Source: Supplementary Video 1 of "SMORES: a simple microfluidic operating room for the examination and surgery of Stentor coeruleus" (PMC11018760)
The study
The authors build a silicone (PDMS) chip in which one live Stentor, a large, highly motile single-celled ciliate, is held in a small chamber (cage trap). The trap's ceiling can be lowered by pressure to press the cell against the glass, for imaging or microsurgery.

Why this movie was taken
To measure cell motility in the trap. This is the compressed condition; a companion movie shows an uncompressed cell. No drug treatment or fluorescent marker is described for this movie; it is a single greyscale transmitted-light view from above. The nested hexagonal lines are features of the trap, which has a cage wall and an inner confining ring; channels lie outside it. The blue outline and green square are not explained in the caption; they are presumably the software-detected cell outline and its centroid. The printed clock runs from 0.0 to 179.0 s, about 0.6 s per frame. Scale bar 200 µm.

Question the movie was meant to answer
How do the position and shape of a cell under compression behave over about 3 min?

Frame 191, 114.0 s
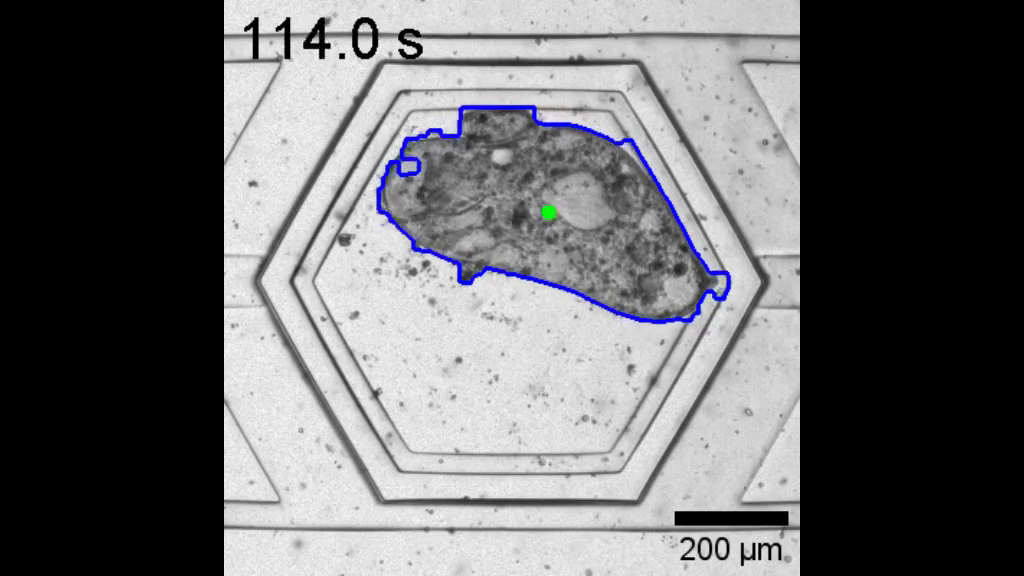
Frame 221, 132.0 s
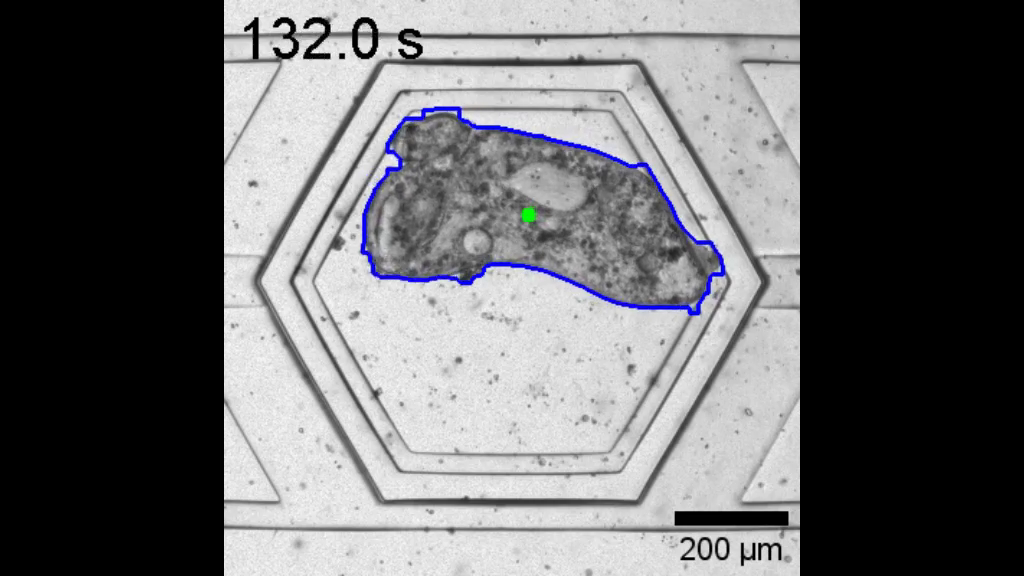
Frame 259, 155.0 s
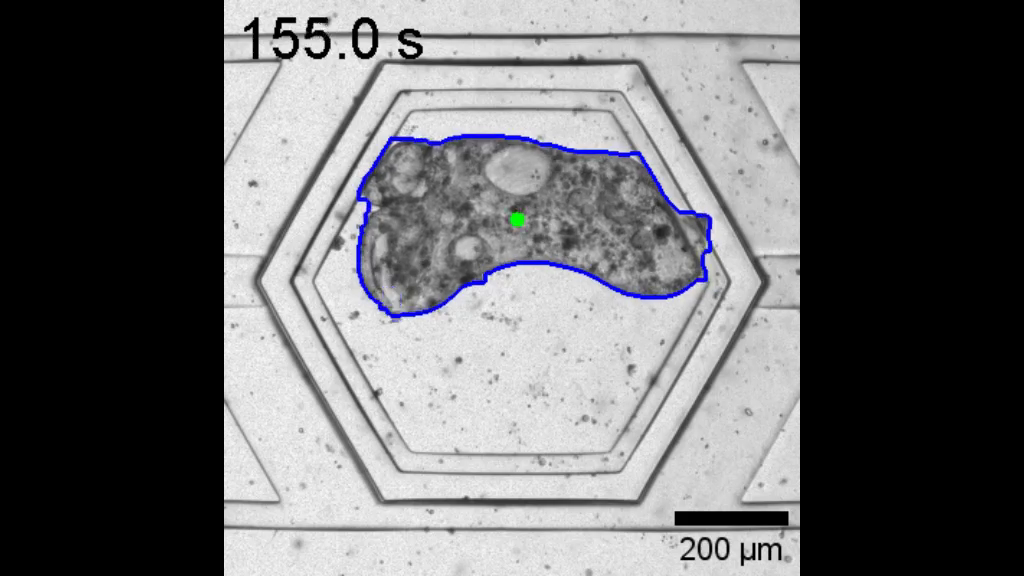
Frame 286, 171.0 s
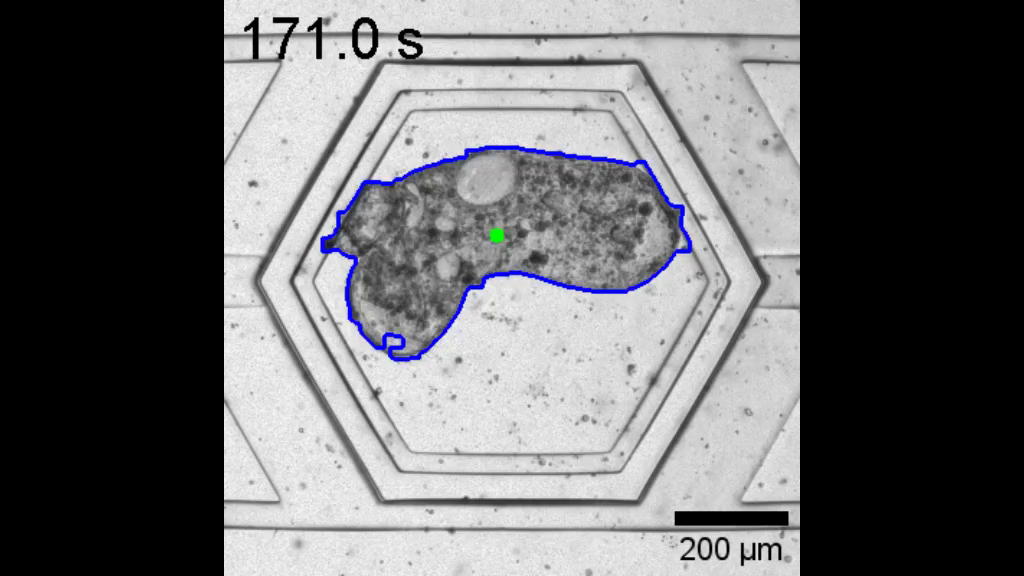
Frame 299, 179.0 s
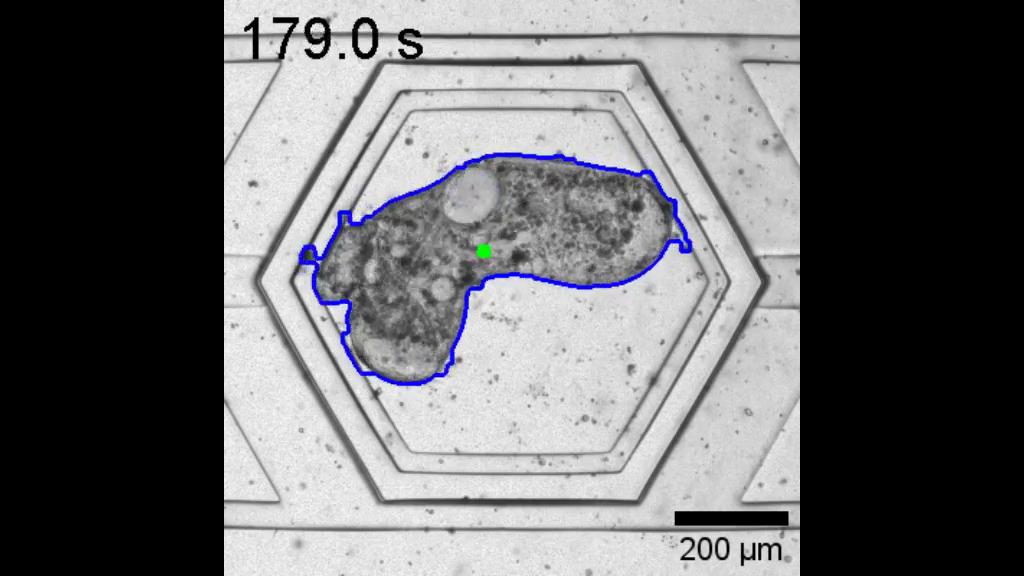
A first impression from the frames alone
Deep cytoplasm moves backward while the ring-side half moves forward, then reverses as the rear comes free. Seen: the dark inclusion cluster drifts toward the rear, stretches into a streak (frames 205-230) and loosens, while the vacuole and flap advance. From about frame 268 a remaining dark fragment moves forward again, at about the time the trailing tip withdraws from beyond the ring. Inference: surface thrust against a held tail may shear a soft interior and store strain that later recovers. Internal circulation or slow one-sided cortical shortening could look similar. The reversal makes this a possible measure of how elastic or fluid the interior is.

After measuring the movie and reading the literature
Squeezed Stentor's inner cytoplasm flows backward, then reverses
In one flattened Stentor, seen once, a strip of inner cytoplasm moved backward while the rest crept forward, and turned round as the tail slipped from under the chamber's ring; why it turned is untested, and most of the internal displacement was not undone.

The tests that would settle cause (timed tail release, ciliary inhibition, injected beads, lobe thickness, a second cell) could not be run here. What follows is one cell and one reversal.

The first reader saw real motion. A dark, food-like cluster in the deep lane moves about 93 µm toward the rear between frames 191 and 266 while the large vacuole and ring-side cytoplasm advance, and then moves about as far forward by frame 299. Forward and backward tracks show that the late fragment is the lower lobe of the same cluster. The cell also turns, and rigid motion accounts for 61-79% of the velocity variance in the rearward windows, but it predicts the wrong direction at the cluster. The distance from cluster to trailing inclusion, which rotation cannot alter, is 293-331 µm before frame 191, falls to 159 µm, and rises to 227 µm. Shear in excess of rotation is positive from about frame 130, negative in 268-276 and near zero after 280.

The turn comes near a mechanical event. A lobe of the rear spreads over the ring strip from frame 191, shrinks from 258 and is gone by 280-282. The cluster turns at 266 and peaks at 8 µm/s at 274; the front speeds up only at 274-276. The rear leads, but the cluster turns about 5 s after the lobe begins to shrink, and only 1 of 3 lobe withdrawals in the movie had a reversal.

Two parts of the interpretation weaken. The held tail is not needed for rearward flow: excess shear begins before the lobe exists and fades as the lobe grows. And little returns: of a 191 µm shift relative to the vacuole, 40 µm is undone by frame 280 and 62 µm by 299, about 21-32%, or about 11% along lab x. Much of the later forward motion is the whole cell advancing.

The pulse could be elastic recoil, fluid returning from the lobe, or the rear rounding up and pulling the tail out. This single greyscale plane does not separate them, and S2 and S4 offer no test. Ciliary thrust was not measured.

The source paper's passages and figures seen track only centroids and call compressed cells immobile; other figures stayed unopened. The nearest opened papers concern viscoelastic-liquid cytoplasm in mammalian cells and Paramecium bending in channels. My searches found no report in Stentor. It is a modest, single-event case of a known kind.

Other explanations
These overlap and are not exclusive.
(a) Whole-cell rotation or bending alone: for, about -16° of turn in 191-230 (whole-cell fit, not affected by the bad seeds) and 61-79% of velocity variance explained in the rearward windows; against, wrong sign at the cluster and near-halving of the inclusion distance. Quadratic (bending) fit was not run. As full explanation 0.07.
(b) Hydraulic return from the lobe: about 1,200 µm2 spread over a lane about 100 µm wide gives about 12 µm at equal thickness (estimate), against about 22 µm excess advance of cluster over vacuole in 266-280. Lobe thickness not measured. 0.3.
(c) Cortical shortening or rounding of the rear: the rear outline rounds and trailing-inclusion speed doubles from about 2 to 4 µm/s at 268; this could cause the tail withdrawal rather than follow it. 0.3.
(d) Front breaking free and pulling the cell: explains advance after 280; front speed rises at 274-276, after the turn at 266. 0.15 for onset.
(e) Motor-driven internal streaming that happens to reverse: excess shear before the lobe fits it; no direct evidence. 0.15.
(f) Mistaken identity or overlay artefact: unlikely, given two-way tracking and neighbouring patches. Depth is unresolved in one plane.

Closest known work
Nearest opened: PMC4728338 (passages opened): cytoplasm of fibroblasts and HeLa cells is a viscoelastic liquid, relaxation times about 0.1-10 s. Same: flow with partial recovery over seconds. Differs: imposed force on a probe, mammalian cells. PMC4541324 (passages opened): Paramecium bends itself against channel walls, modulus about 4 kPa. Same: a confined ciliate deforming itself. Differs: whole-body shape, no internal flow in the passages read.
PMC11018760 (source, passages opened): same movie, centroid only. PMC8017755 (passages opened): Stentor wounding; nothing on cytoplasmic recoil in the passages returned.
Not opened, abstracts only: PMC2131778, constant-direction microtubule-based streaming in Paramecium bursaria; PMC4966953, cortex-driven flow in worm embryos and mouse oocytes.
Left as new: one descriptive instance in one compressed Stentor of a non-rigid counterflow that reverses around tail withdrawal. The physics is of a known kind.

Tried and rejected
Cluster tracks from wrong seeds replaced by two-way darkness-centroid tracking. Rigid and affine motion fail at the cluster, though they explain most of the field. Rearward fraction of patches is in the lab frame and includes rotation, so I rely on shear minus rotation. Other lobes over the ring: lower-right (frames 1-25) and mid-body (about 41-120, up to about 310 px) vanished with no collapse and rebound of the inclusion distance; excess shear was near zero or slightly negative in 30-125. They differ from the tail lobe in place, and the second faded slowly, so they are weak controls. The idea that deep counterflow needs the held tail is rejected by its earlier onset and its decline as the lobe grew. S2 and S4 gave no usable test.

